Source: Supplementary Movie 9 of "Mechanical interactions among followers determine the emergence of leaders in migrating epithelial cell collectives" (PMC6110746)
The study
The authors grow confluent epithelial monolayers inside a confinement, lift it off so that the sheet can migrate into free space, and study what governs where leader cells arise at the margin. They define a leader cell as a margin cell with a large lamellipodium that moves ahead of the others.

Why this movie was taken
It compares monolayers with altered actomyosin contractility. Four phase contrast panels, no fluorescent marker: control (top left), blebbistatin, a myosin II inhibitor that lowers contractility (top right), calyculin A, a phosphatase inhibitor that raises it (bottom left), and the RhoA activator CN03, also used to raise it (bottom right). The methods give 5 µM blebbistatin and 1 nM calyculin A, added 1 h before release and kept on during migration; no CN03 dose is given. Cells are probably MDCK II (not stated for this movie). Each panel starts at 0 min with the sheet on the left and has its own clock; the last printed times differ between panels (345 to 690 min). Scale bars 100 µm.

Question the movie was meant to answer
Does changing contractility affect how the margin advances, and the number and spacing of leader cells?

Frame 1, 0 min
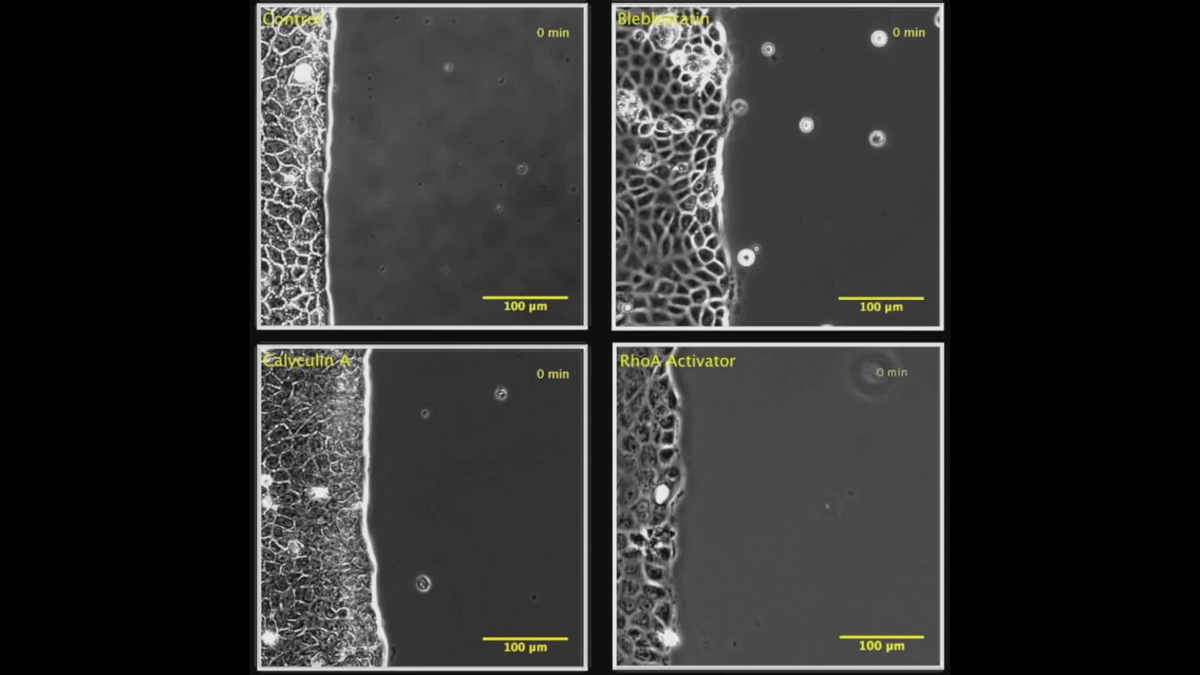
These are epithelial sheets, probably MDCK, whose cells are held together by cadherin junctions coupled to actin and myosin II. In such sheets, myosin tension passes from cell to cell and into the substrate through focal adhesions, and often along an actin cable at the free margin. Rac- and Arp2/3-driven actin polymerization pushes out lamellipodia. A leader cell needs protrusion at its front, but whether it emerges may also depend on how hard its neighbours and followers pull. The experiment lowers contractility with blebbistatin, or raises it by blocking myosin phosphatase (calyculin A) or activating RhoA, and asks whether leader number and spacing change.

At release, all four sheets are still cohesive and none has a leader cell. The control and calyculin A margins are nearly straight, with a bright phase halo suggesting a tall, steep edge shaped by the confinement. Blebbistatin-treated cells keep a tight cobblestone packing, so an hour of partial myosin inhibition has not broken their junctions, though thin, flat material beside the margin at two sites may be early spreading. The RhoA-activator margin is slightly uneven with a weaker halo, so its edge cells are probably flatter. Cell packing also differs between sheets, especially the crowded calyculin A one, which could affect migration independently of contractility.

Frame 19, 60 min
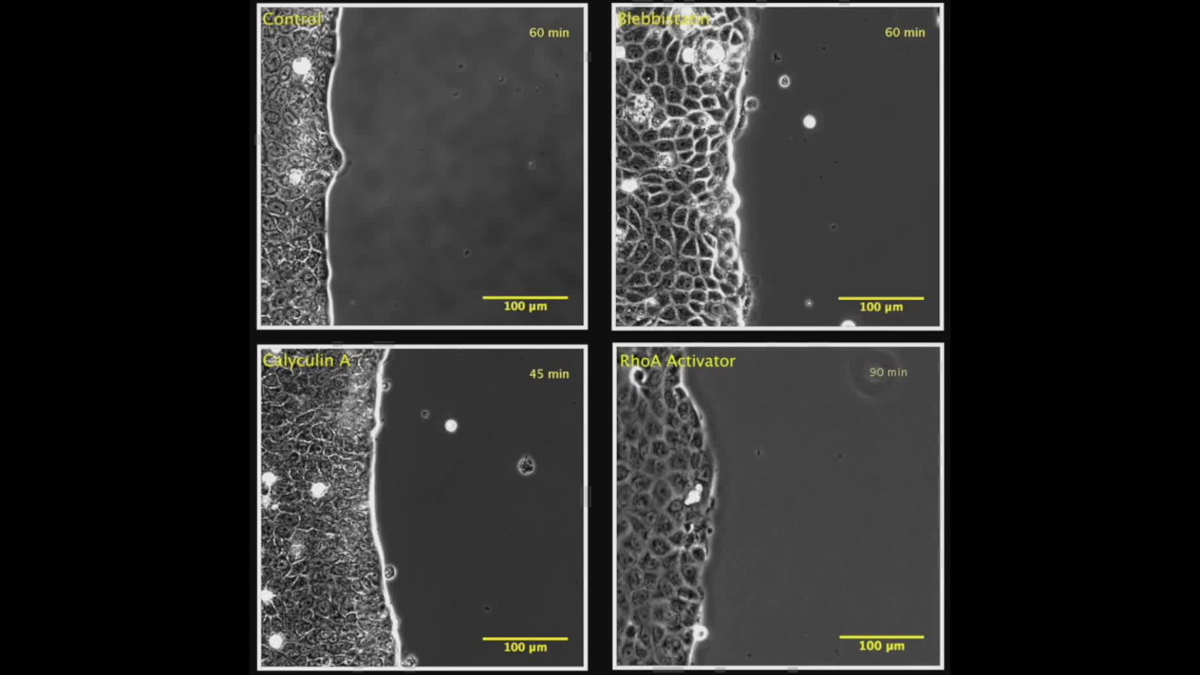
The sheets are starting to move while staying cohesive, and the control has broken the symmetry of its margin first. One site there begins to bulge at about 40 min and stands some 15–20 µm proud by 60 min, while the margin on either side and the cells behind it hardly move. It could be a future leader. It keeps a bright halo and shows no large lamellipodium, but a thin fringe a few µm wide already lines it from 40 min. Its own protrusion and force from cells behind therefore both remain possible causes.

Blebbistatin-treated cells advance roughly 15–30 µm along most of the margin, which becomes only finely scalloped, and cells well behind it move about as far. Partial myosin inhibition therefore does not stop the start of migration, probably because actin-driven protrusion still works. In calyculin A the margin creeps forward smoothly, about 5–20 µm by 45 min. RhoA-activated cells advance some 25–35 µm along most of the margin by 60 min, as fast as under blebbistatin, and form a broad, thin-edged arc by 90 min. Followers there move with the edge; one end of the margin gains only about 15 µm, which limits any stage drift. No sheet has a clear leader yet.

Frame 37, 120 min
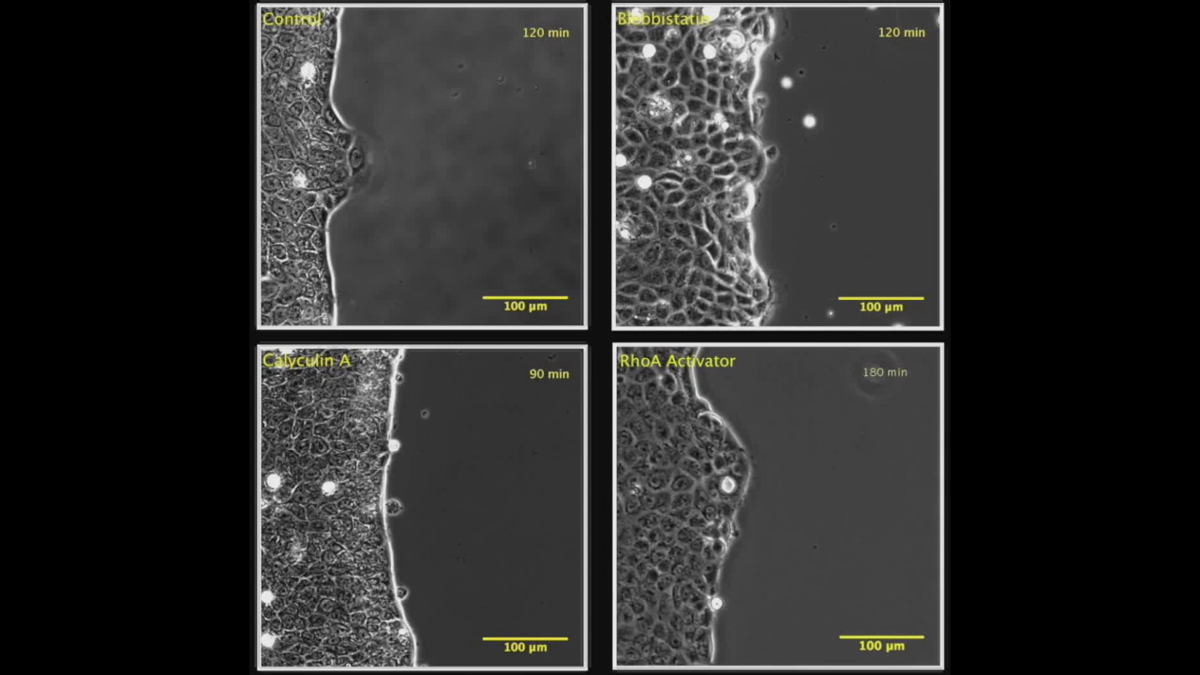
The control sheet has made its first leader: the cell at the early bulge has flattened and polarized outward. By 80 min the bright halo breaks there and a thin lamellipodium appears, and by 120 min it is a broad fan reaching about 45 µm past the old bulge, with the cell body behind it. The margin on either side hardly moves. The bulge came before the large lamellipodium, which fits force from behind helping to start it, but the fringe it carried from the outset means local protrusion could have started it too.

Blebbistatin-treated cells instead gain roughly 15–30 µm along most of the margin. One lobe midway along it gains about 45 µm and spreads a faint, thin fan between 100 and 120 min, and other stretches of the edge carry thin fringes. No single cell dominates yet. Reduced myosin tension probably leaves protrusion less restrained along the edge.

In calyculin A the edge moves another 15–20 µm, smooth and leaderless. RhoA-activated cells build their arc into a broad wedge, about 40 µm further at its apex over 90 min. Its thin front is a candidate leader site, so the two contractility-raising drugs do not yet act alike.

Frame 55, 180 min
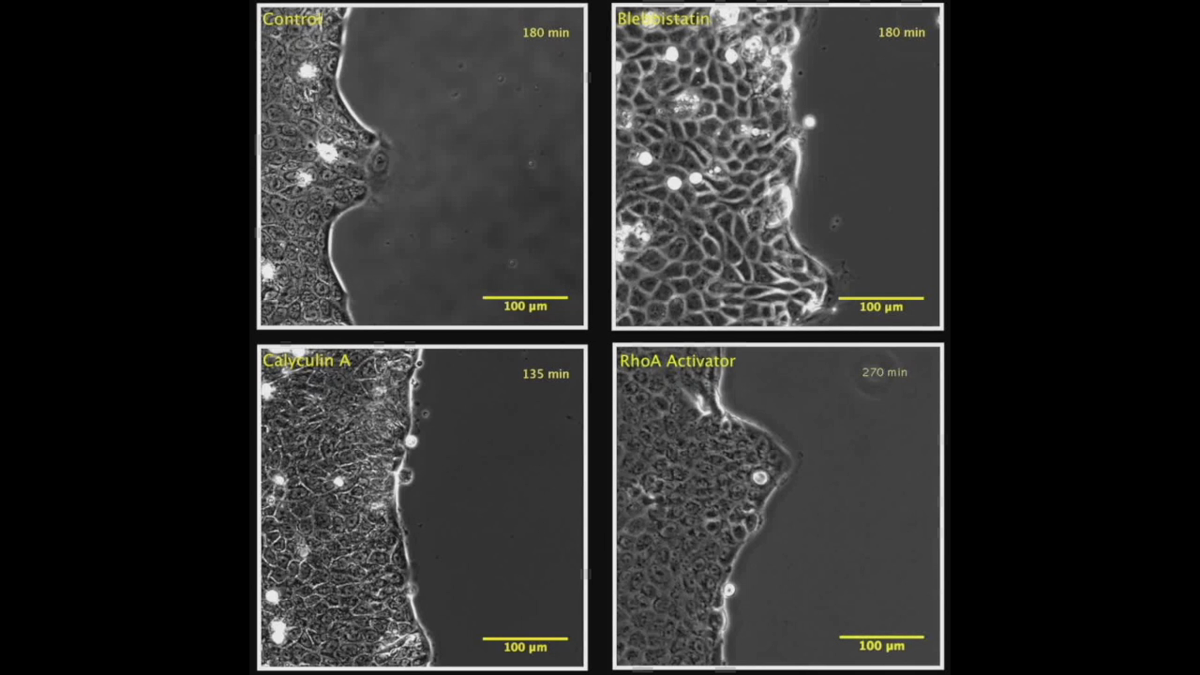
Leaders now emerge even where contractility is altered. With myosin partly inhibited, one blebbistatin-treated margin cell group spreads a broad, thin lamellipodium by 140 min. Cells behind it stretch toward the front at the same time, from about 1.5 to 1.7 times longer than wide by 160 min, and the lobe gains about 70 µm. This suggests that residual tension is still transmitted through intact junctions. The earlier mid-margin lobe does the opposite: its thin fan has withdrawn into a bright edge by 160–180 min. The rest of that margin advances some 20–45 µm.

The control leader moves about 30 µm and draws followers into a short finger. One follower behind it darkens and shrinks to a spindle by 160 min, then becomes a bright, rounded body by 180 min, probably a dying cell being extruded; the sheet stays closed around it. The nearby margin lags in smooth, concave, bright-edged arcs. In epithelia, concave edges tend to move by purse-string contraction and convex ones by lamellipodia [PMC12527913], so an actomyosin cable probably restrains protrusion there.

RhoA-activated cells sharpen their wedge into a point with a thin front, about 50 µm further over 90 min, with followers advancing too: a likely leader. Calyculin A cells advance 15–25 µm in 45 min, still without one, but their clock reads only 135 min.

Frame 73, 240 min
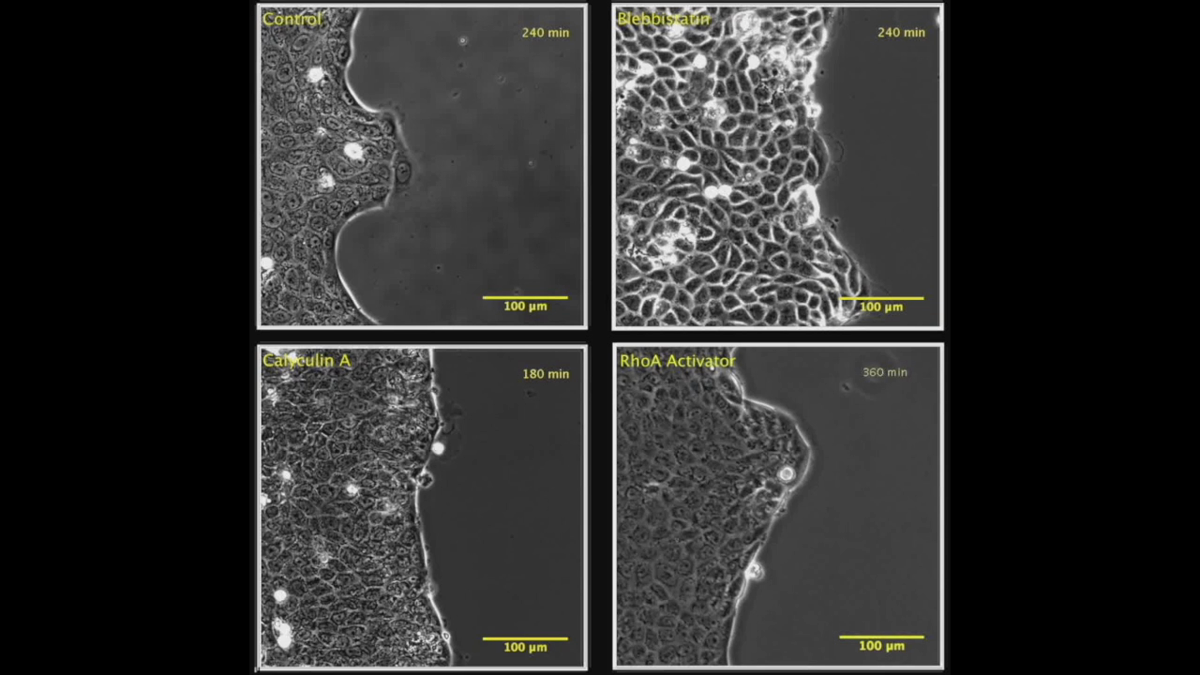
The control sheet now moves as a multicellular finger. The leader advances about 25–30 µm and cells behind it gain a similar distance, while a neighbour joins the front and broadens the tip. The adjacent concave margins gain only about 10 µm, still consistent with cable restraint. The leader's large fan is less obvious, so follower force may contribute, but motion alone cannot separate push from pull.

Blebbistatin-treated cells protrude again at the mid-margin lobe, which forms a second broad lamellipodium by 220–240 min, roughly 150 µm along the margin from the first. That one gains about 40 µm. Its stretched followers become less elongated by 200 min, probably as they catch up and rearrange. Partial myosin inhibition thus permits closely spaced protrusive sites here, and such a site can withdraw and restart.

Over 90 min, RhoA-activated cells gain only 15–20 µm at the apex while its flanks and followers catch up; the point blunts and its thin front retracts or thickens, weakening my "likely leader" reading. Calyculin A cells advance 20–25 µm over 45 min, interior cells less. At one site a thin fringe appears by 150 min and becomes a lamellipodium about 25 µm deep by 180 min, while the bright edge behind it has bulged 10 µm or less: an incipient leader.

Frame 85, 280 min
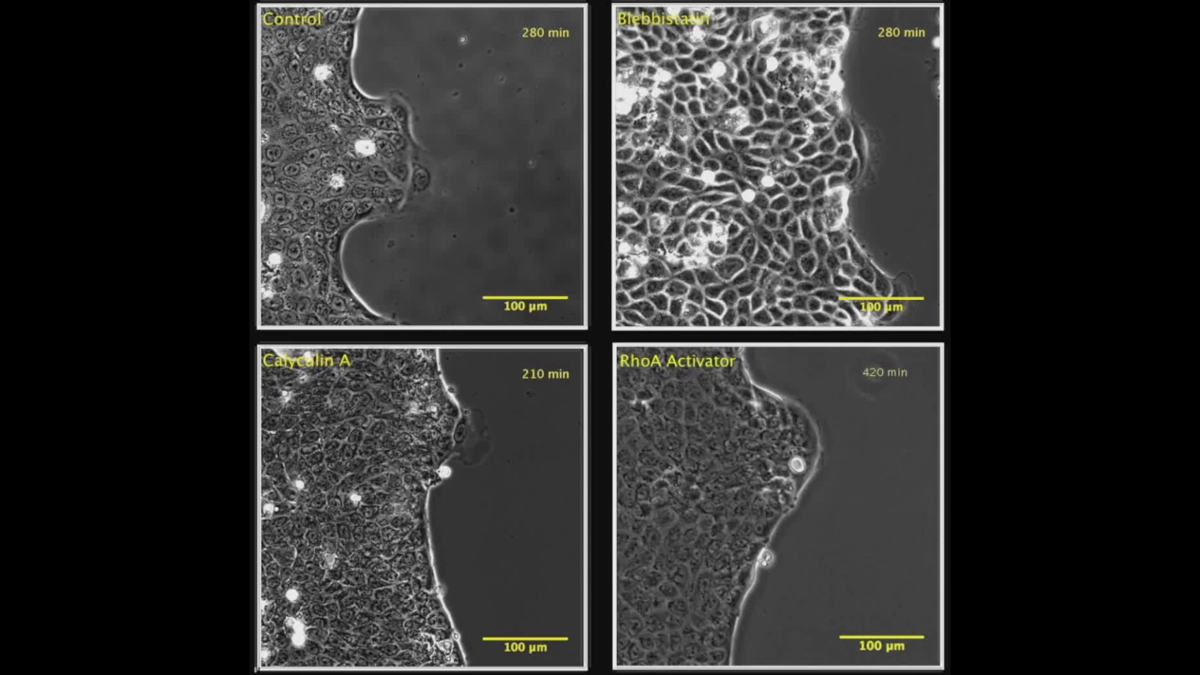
Calyculin A cells turn their first protrusive site into a leader, so this treatment delays rather than abolishes leader formation here, unless field differences explain the timing. The lamellipodium begun by 180 min widens into a broad, thin sheet about 35 µm deep by 195 min. By 210 min a flattened cell has moved outside the bright edge line and the site bulges about 30 µm. The rest of the margin and the interior gain only 10–15 µm. Here the fan was already larger than the bulge behind it, whereas in the control the bulge outgrew a thin fringe first. Follower push is therefore not evident as the trigger, though traction on the substrate is invisible here.

Blebbistatin-treated cells gain some 30–50 µm along most of the margin, interior cells included; specks on the substrate had stayed put earlier, so drift is an unlikely cause. Both lobes keep thin fronts, and some followers elongate again, suggesting tension still passes through intact junctions.

The control leader moves about 20 µm, followers and concave arcs about 7–14 µm, so it extends the finger partly by outpacing them. RhoA-activated cells gain only about 12 µm at the apex over 60 min and round into a dome, further weakening the leader reading.

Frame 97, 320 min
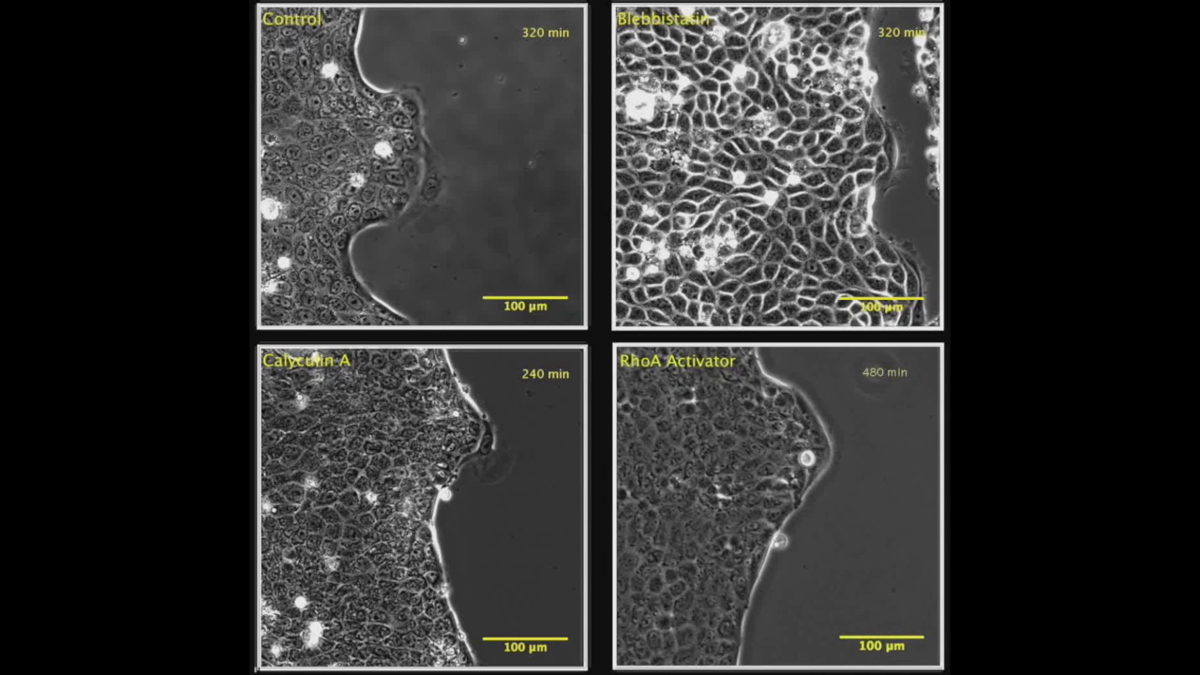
The control finger is now filling in from behind: its leader gains only about 10 µm while followers, marked by debris riding on them, gain about 20 µm, and the upper shoulder advances to blunt the tip. That reverses the last interval's outpacing and shows that leader and follower speeds alternate. The concave arcs lag at 5–10 µm.

Blebbistatin-treated cells advance roughly 25–35 µm almost everywhere, interior included, and a band of followers stays strongly elongated toward the front. Bright, rounded material, probably an opposing margin, enters from across the gap moving the opposite way, which argues against shared drift as the main cause. Both broad lamellipodia persist, so partial myosin inhibition still permits collective migration.

In calyculin A the leader's body moves about 30 µm over 30 min, while most other margin gains 5–12 µm. Its thin fan persists but swings to one flank, facing along the margin as well as outward, while the forward edge of its body turns bright, probably through thickening or local retraction. The leader therefore keeps a lamellipodium but redirects it.

RhoA-activated cells move only about 12–15 µm over 60 min, dome and flanks together, without a leader.

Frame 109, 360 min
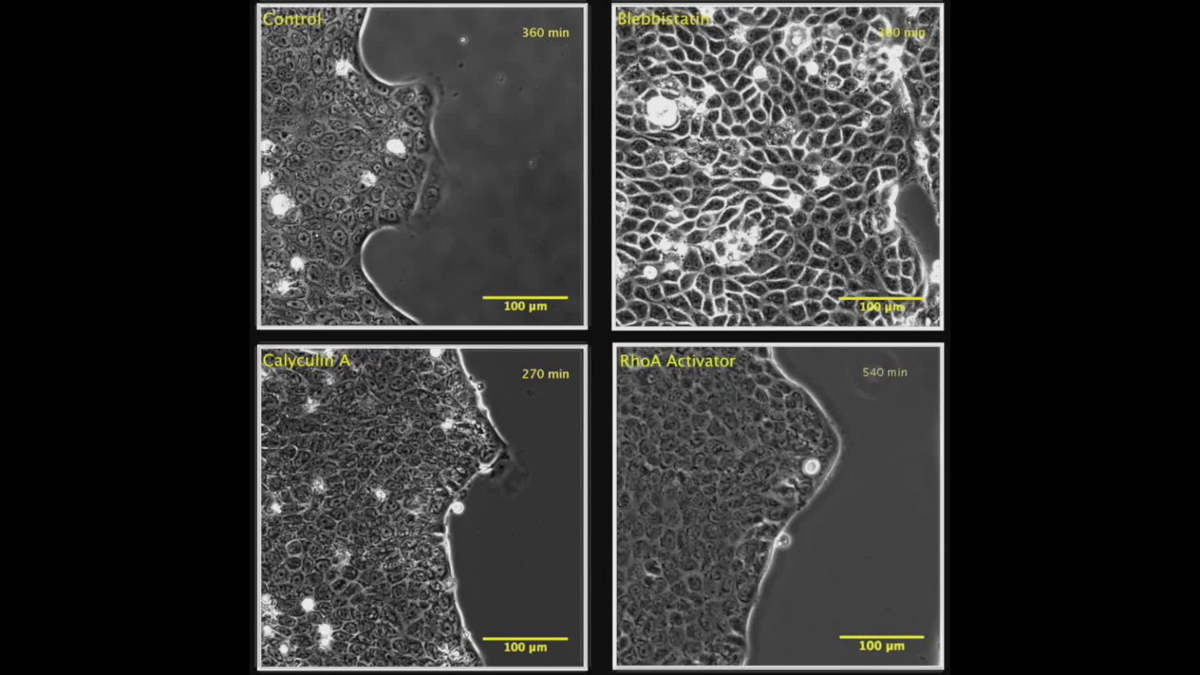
Blebbistatin-treated cells have begun closing their gap. The opposing material keeps approaching, and between 340 and 360 min it meets the mid-margin (second) lobe and the margin on that lobe's far side, leaving a bright seam. A pocket stays open between the two lobes, beside the bright, less-spread margin segment, and the first lobe's front is just reaching opposing cells at the edge of view. This supports my reading of an opposing sheet. Interior cells still advance about 25–33 µm, with followers elongated, so migration continues under partial myosin inhibition. Both lobes lose most of their free edge; whether junctions form across the seam is not visible.

The control leader body hardly advances, while followers and the upper shoulder gain about 15 µm, making the tip a broad, multicellular front with only a thin fringe. The lower concave arc also gains about 17 µm, faster than before, so any cable there does not stop it moving with the sheet.

In calyculin A the tip no longer outpaces its neighbours, both gaining about 15 µm in 30 min, though a thin lamellipodium remains. RhoA-activated cells advance only 7–10 µm over 60 min, still leaderless.

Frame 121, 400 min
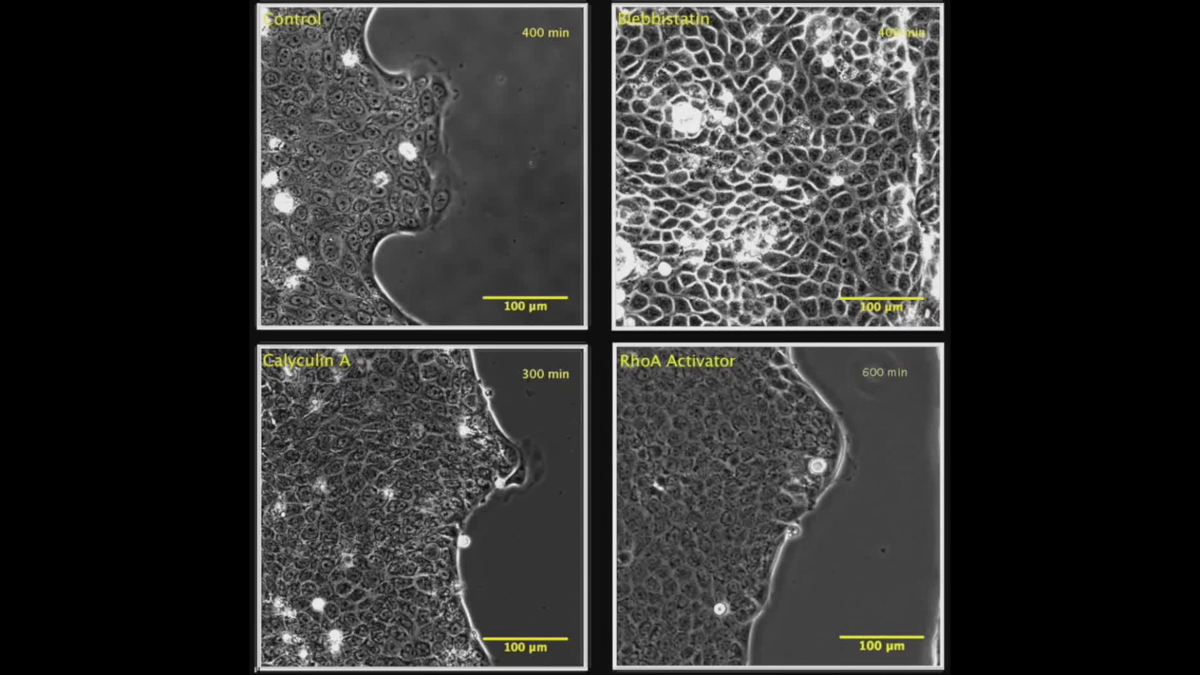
Blebbistatin-treated cells finish closing the gap in view: the last pocket is still open at 380 min and gone by 400, leaving a bright seam. Cells at the seam gain only about 10–15 µm while those roughly 200 µm or more behind gain 25–30 µm and stay elongated. The slowing thus reaches the front first and followers later, as expected if contact stops the front. The margin is therefore no longer informative about leader spacing, and phase contrast cannot show whether junctions have formed across the seam.

Control finger cells resume protruding. The upper tip cells widen their thin fringe into a broad, ruffled lamellipodium that partly faces the neighbouring concave bay, while the original leader re-extends its own about 130 µm away; a bright edge persists between them. Bodies and followers advance about 10–15 µm together, so one finger now has two protrusive sites.

In calyculin A, the tip and cells just behind it gain roughly 20 µm in 30 min, against about 10–15 µm elsewhere, and the fan widens again after contracting at 285 min, so this leader persists after its earlier stall. RhoA-activated cells gain about 8–12 µm over 60 min; a faint apical fringe may be new protrusion, but no clear leader has formed.

